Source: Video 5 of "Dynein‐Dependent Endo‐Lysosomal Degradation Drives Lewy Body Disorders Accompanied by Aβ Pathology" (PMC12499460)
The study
The authors culture mouse primary hippocampal neurons beneath hippocampal brain slices from 9-month-old wild-type or 5xFAD (Alzheimer's model) mice, add preformed α-synuclein fibrils (PFFs), and ask how the neurons handle the fibrils they take up.

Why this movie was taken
It is the wild-type slice condition of a pair of live recordings; the other uses 5xFAD slices. Neurons carry lysotracker, which marks acidic organelles such as lysosomes, and PFFs tagged with pHrodo red, a pH-sensitive dye that is dim in neutral medium and visible in acidic organelles. Red should be the PFFs and green the lysotracker; the green assignment is inferred, as the text does not state it. Yellow means both signals overlap. Single panel, 30 frames, 435 by 462 pixels. Frame interval and scale are not given.

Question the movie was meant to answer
How do the lysotracker and fibril signals behave over time in these neurons, where are they, and do they overlap?

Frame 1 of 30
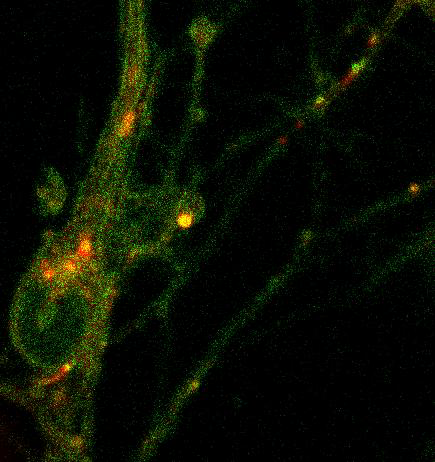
The neuron has already taken up α-synuclein fibrils and holds many of them in acidic organelles, through both its cell body and its processes. In other neurons, internalised fibrils pass from endosomes to lysosomes (PMC12758206) as proton pumps lower the lumenal pH; motors carry these organelles along microtubules, and many from distal axons return to the soma, where mature lysosomes concentrate (PMC5235353). pHrodo brightens with acidity, so its signal reports fibrils in acidic compartments, and fibrils still in neutral medium would be largely invisible.

Here the soma surrounds a large, dimmer nucleus, and organelles carrying both pHrodo-PFF and lysotracker cluster where the thick dendrite emerges, with more in its shaft. A nearby swelling holds one intense double-positive organelle, probably a fibril-loaded lysosome. In the thin neurite, lysotracker marks two organelles, a brighter one farther out and a dimmer one nearer the soma, and both sit in PFF signal. PFF streaks and puncta without lysotracker are weak evidence of separate cargo, because the PFF channel is averaged over about three frames on either side and wraps from the first frame to the last. The faint lysotracker filling the cytoplasm is probably background dye, so only puncta should count as organelles.

The recording can show whether these organelles move, meet, or change signal beneath a wild-type slice. Overlap alone places fibrils in acidic compartments; it does not show that they are being degraded.

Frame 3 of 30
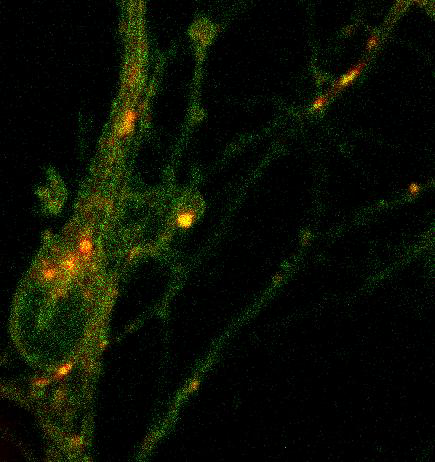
A fibril-loaded acidic organelle is travelling along the thin neurite toward the imaged soma, while most of the soma's store holds still. Its lysotracker signal advances in each frame toward a dimmer double-positive organelle that barely moves, closing about a third of the distance between them by frame 3. A directed advance like this fits motor transport along microtubules, probably by dynein if the neurite's minus ends lie somaward. The PFF signal looks like a separate body ahead of it, but lysotracker shows only the one organelle there; PFF averaged over neighbouring frames would smear along the path in just this way, so no meeting or fusion is shown. Two PFF puncta farther somaward fade out by frame 3 without ever showing lysotracker, and are probably carry-over from that averaging rather than organelles that joined the chain.

Beneath the nucleus, a double-positive organelle creeps along the nuclear border, away from the side where the thin neurite meets the soma. The long PFF streak there clears to leave this organelle and a fainter spot beyond it; the bridge between them never appears as a lysotracker tubule, so fission is not supported. The cluster at the dendrite base and the bright organelle in the swelling barely move, as expected of large, loaded lysosomes that are tethered or crowded.

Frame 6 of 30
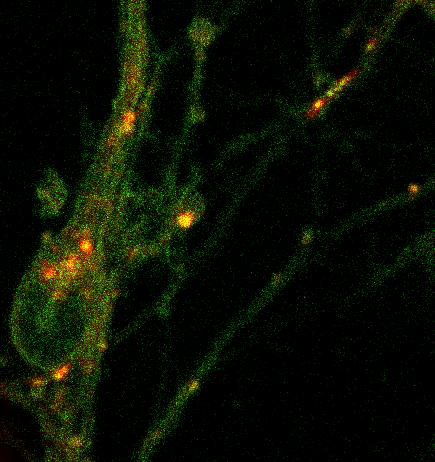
The travelling organelle in the thin neurite keeps advancing on its stationary neighbour and is about to reach it. Its lysotracker signal stretches as it goes, and by frame 6 appears as two pieces strung along the neurite, with the neighbour just ahead and little moved. The stretch could be a tubule drawn out by motors, as lysosomes do in other cells, two small organelles moving in file, or movement during the scan. The nearly continuous PFF chain behind and ahead of the lysotracker pieces adds little, since averaging across frames paints the path the organelle has just taken and is about to take; it should not be read as separate fibril organelles sorting to either side. Docking or fusion therefore cannot be judged yet, only approach.

Beneath the nucleus, the double-positive organelle slides farther along the nuclear border and slows by frame 6, keeping both signals. At the dendrite base, in the shaft and in the swelling, loaded organelles keep their positions and their overlap, so mobility remains local, with no visible net delivery to the soma from the neurite. Nothing yet indicates fibril clearance.

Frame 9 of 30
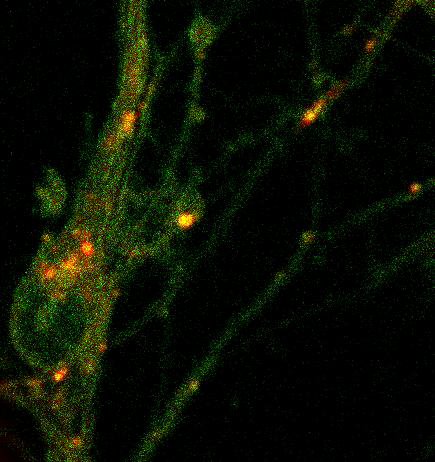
The travelling organelle has caught up with its neighbour in the thin neurite, and the two now move on together toward the imaged soma. Their lysotracker signals run into one body over frames 7 and 8, and that body, whose forward part had stayed in place until frame 6, shifts along the neurite, slowing as it goes. Dynein hauling docked organelles along microtubules would fit, but it is not clear that this neurite belongs to this soma, and in dendrites mixed microtubule polarity lets dynein move late endosomes either way (PMC10035078). One lysotracker body could mean fusion, docking or close packing, and only a later separation, or its absence, could help tell these apart.

PFF still spreads ahead of and behind the body and dims on the trailing side. Averaging over frames accounts for both, so the dimming does not report lost acid or cargo.

Beneath the nucleus, a fainter double-positive organelle moves off from the loaded one toward the process leaving the soma on the far side. The loaded organelles at the dendrite base, in the shaft and in the swelling stay in place and keep both signals, so the main fibril store remains acidic and largely immobile.

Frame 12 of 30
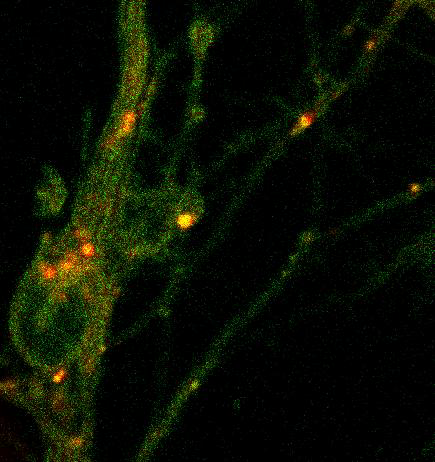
The joined organelles in the thin neurite are slowing almost to a halt. Their shared lysotracker body still creeps toward the imaged soma, but by smaller steps in frames 10 to 12 than at the approach, as if the motors were stalling, the load were tethered, or the neurite were crowded. By frame 12 the body lengthens on its somaward side, which could be a second organelle emerging from the pack or a tubule starting to extend. The apparent exchange of labels, with a PFF-rich tail giving way to lysotracker and PFF gathering behind, is what PFF averaged across frames would produce around a decelerating organelle, so it says nothing about whether the lumens have mixed. The trailing PFF fades for the same reason.

In the lower neurite, a small double-positive organelle takes short steps in the opposite direction, toward the side from which the thin neurite's cargo came, so transport here is not all one way. Beneath the nucleus, the faint organelle that set off earlier runs out along the far process and nears the edge of the field. The large loaded organelles in the soma, dendrite and swelling hold their place and both signals, so the main store still shows no clearance.

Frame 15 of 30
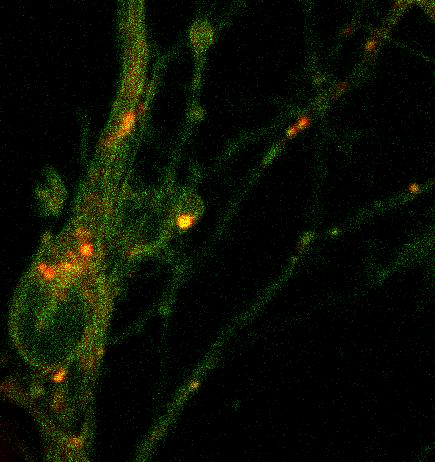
The joined organelles in the thin neurite now come apart into three. By frame 14 the single lysotracker body resolves into two adjacent puncta and a streak that pulls ahead along the neurite, toward the imaged soma, and at frame 15 the streak is clear of them. As it leaves, the pair keeps a little over half of the former body's lysotracker signal, and pair and streak together account for nearly all of it. The streak therefore probably left the cluster itself rather than passing by. Two organelles went in, so a docked neighbour departing, fission, or an unresolved third organelle all remain possible; stable complete fusion into one body is less likely.

Faint PFF runs ahead of the streak, near where lysotracker arrives one frame later. That lead is expected when PFF is averaged with the frames to come, so it suggests that the streak carries some fibrils rather than that PFF and acidity travel separately.

In the lower neurite, a compact lysotracker punctum with PFF appears beside a branch point at frame 13 and stays nearly put, probably another small carrier pausing.

In the soma, one loaded cluster resolves into two touching puncta, but the main store remains in place and double-positive.

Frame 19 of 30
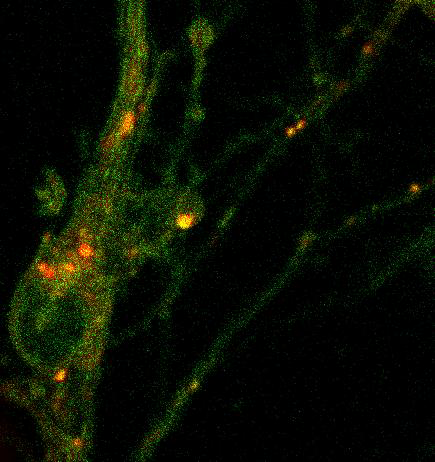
A small acidic carrier has broken free in the thin neurite and is running steadily toward the imaged soma, while the fibril-loaded pair it left behind stops. The lysotracker streak advances in every frame, fastest over frames 16 to 18, without reversing. That directed run fits motor transport along microtubules, probably by dynein if this neurite's minus ends lie that way, and the widening gap argues against a tubule still attached to the pair. Faint PFF signal lies along the carrier's track, ahead of it and between it and the pair, as expected if one fibril-bearing organelle is averaged over several frames in the PFF channel; it does not require separate fibril carriers.

The stationary pair does not recover the lysotracker signal it lost when the streak emerged: it keeps roughly the same lower total through frame 19, so the loss looks like real departure of material. Both of its puncta carry PFF and lysotracker.

In the lower neurite, the small punctum moves on over frames 16 to 18, dimming as it goes, and slows by frame 19 at a new place farther from the branch point. It travels opposite to the carrier. The soma, dendrite and swelling keep their loaded, acidic store.

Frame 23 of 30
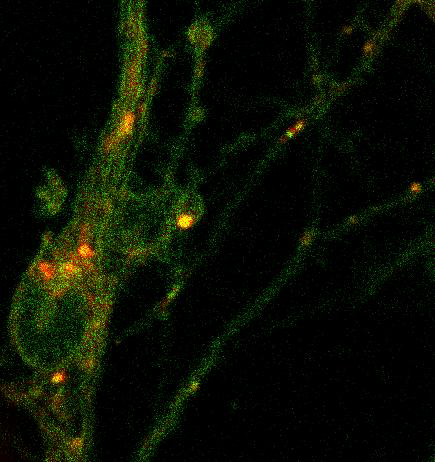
The small acidic carrier keeps running toward the imaged soma, and it is probably a fibril carrier. Its lysotracker streak advances in every frame without reversing. PFF signal follows the same track, reaching ahead of it as well as behind, and becomes clearer by frame 22 near the place lysotracker reaches at frame 23. Because PFF here is averaged across neighbouring frames, signal ahead of the carrier is expected of one moving fibril-bearing organelle, and its brightening at one spot can simply mean that the carrier lingers there. It is not evidence of acidification or of fibrils leading the lysosome. Averaging also dilutes PFF in whatever moves, so the carrier's lysotracker-rich look understates its cargo.

The persistent run fits processive dynein transport, if microtubule minus ends lie toward the soma. The carrier is now near the bend in the neurite beside the soma but has not entered, so delivery remains unproven.

The pair left behind stays near its stopping place. Its lysotracker puncta step back slightly at frame 21 and return at frame 22, small tethered movements that the averaged PFF does not follow; this alone makes PFF seem to protrude on the soma-facing side. The main stores in the soma, dendrite and swelling remain loaded and acidic.

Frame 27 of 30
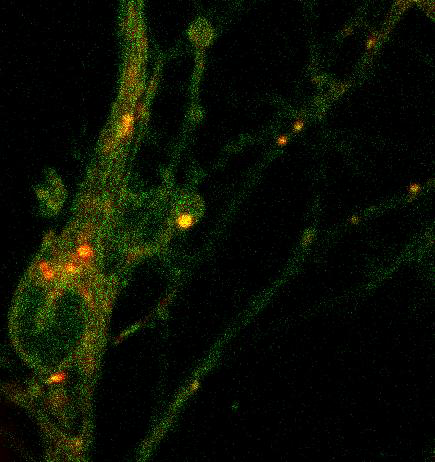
The tethered pair in the thin neurite finally separates into two fibril-loaded organelles. The rear one stays nearly put while the other steps toward the imaged soma over frames 23 to 25 and stops. By frames 26 and 27 both are compact and double-positive. Their labels coincide once movement stops, as expected when the averaged PFF no longer smears, so this is the pair's cleanest evidence of fibrils inside acidic organelles. The split suggests docked neighbours parting, since two puncta were already resolved from frame 14, though fission of a larger body at that time would look similar.

Ahead of them, the small carrier hesitates at the bend over frames 23 to 24, advances fastest over frames 25 to 26, then slows beside the soma. Such pauses and bursts fit dynein-driven transport. PFF extends ahead of the carrier toward the soma's edge and back to the bend where it paused. Both parts match the carrier's own positions in neighbouring frames, so neither PFF entering the soma nor a second carrier is shown.

Beneath the nucleus, the loaded organelle lengthens and tilts over frames 25 to 27, before the carrier reaches the soma. The soma, dendrite and swelling keep their main loaded stores, with no visible clearance.

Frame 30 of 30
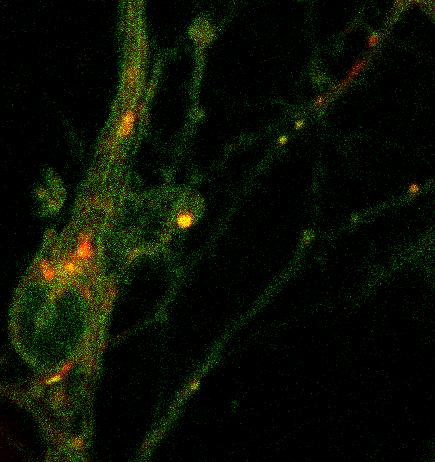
The small carrier completes its run to the soma's edge. Its lysotracker streak meets the soma at frame 28 and is gone from the neurite by frame 29. It may have entered, but the soma's own lysotracker background would hide so faint a streak, and it could equally have left focus or followed the neurite across the cell. Over the whole run it covered about three nuclear widths in fourteen frames. PFF lingering on its track after it has gone is expected from averaging across frames and does not show a second carrier.

The PFF-rich extension that appears beneath the nucleus by frame 30 is not delivered cargo. It has no lysotracker counterpart and lies where the loaded organelle there sat in frame 1, as the wrapped PFF channel would place it. The same holds for the elongated PFF signal and spot behind the separated pair, which match the neurite's organelles in frame 1, and for the pair's lower PFF at frame 30, which follows from averaging with frames before it arrived there. None of these shows continuing traffic, fusion or degradation.

In lysotracker, the pair holds its place and its brightness. The main soma, dendrite and swelling stores stay loaded and acidic, so this recording shows transport and overlap, not clearance.

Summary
Neurons take up α-synuclein fibrils into endosomes that acidify and mature into lysosomes, while motors redistribute them. This neuron keeps two populations. Large fibril-loaded acidic organelles at the dendrite base, in its shaft and in the swelling stay fixed through frames 1–30; one beneath the nucleus creeps only briefly (frames 1–6). In the thin neurite, a loaded organelle travels somaward, joins a stationary one (frames 7–8), and the two creep on together and slow. At frames 13–15 the cluster comes apart into a pair and a small carrier, which takes about two-fifths of its lysotracker signal and reaches the soma's edge by frame 28; dynein is a likely motor. The pair separates over frames 23–25. Other small organelles move the opposite way in the lower neurite and out along the process beyond the nucleus, so traffic is not all somaward.

The PFF channel is averaged over roughly three frames on either side and wraps between the last and first frames; lysotracker is not. PFF that leads, trails, swaps sides or appears alone around moving organelles is therefore not evidence of separate cargo, fusion or delivery. Motion is read here from lysotracker.

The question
Largely answered for location and overlap. Lysotracker and PFF overlap persistently in stationary organelles at the dendrite base, in its shaft, beneath the nucleus and in the swelling (frames 1, 6, 15, 23), so many visible fibrils occupy acidic compartments. Averaging does not affect this where nothing moves. Mobile neurite organelles also carry both signals: the pair coincides in both once it stops (frames 26–27), and the carrier's whole track holds more PFF relative to lysotracker than diffuse cytoplasm does, though less than the pair. Its fibril content is therefore likely, but frame-by-frame overlap during movement cannot be judged. Both signals in the swelling stay steady, and the other main stores show no sustained loss. pHrodo reveals mainly acidic fibrils, so overlap is partly built in. In other primary neurons full-length internalised fibrils lasted about 12 hours at half-life and truncated forms longer (PMC12758206), so a stable store in a live recording of unknown length says little about degradation. A wild-type effect cannot be judged from one cell; the 5xFAD companion is also one field, shows more of its processes fading from view, and carries the same PFF averaging.

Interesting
1. Mobility differs between organelles: a small carrier averages more than twice the speed of the loaded organelle that travels at the start, and the largest stay put. Heavy cargo might hinder motors, or mature lysosomes might be tethered. That a well-loaded organelle moves at all argues against cargo alone. The contrast is clear, its cause uncertain. Tracking speed against PFF content, with unaveraged channels and dynein inhibition, would test this.

2. The swelling retains one intense double-positive organelle throughout. It could be a local transport block, or a normal storage site. Retention is clear; blockage is speculative. Microtubule and motor imaging, longer recordings and a no-fibril control would distinguish these.

3. Two acidic organelles join, share one outline for about six frames, and three leave. Lysotracker is nearly conserved across the split, which fits docking of neighbours, one of them unresolved at first, or fusion followed by fission. The joining and parting are secure because lysotracker shows both; the mechanism is not. Super-resolution imaging of LAMP1 membranes, with a lumenal content-mixing dye, would tell contact from fusion and fission.

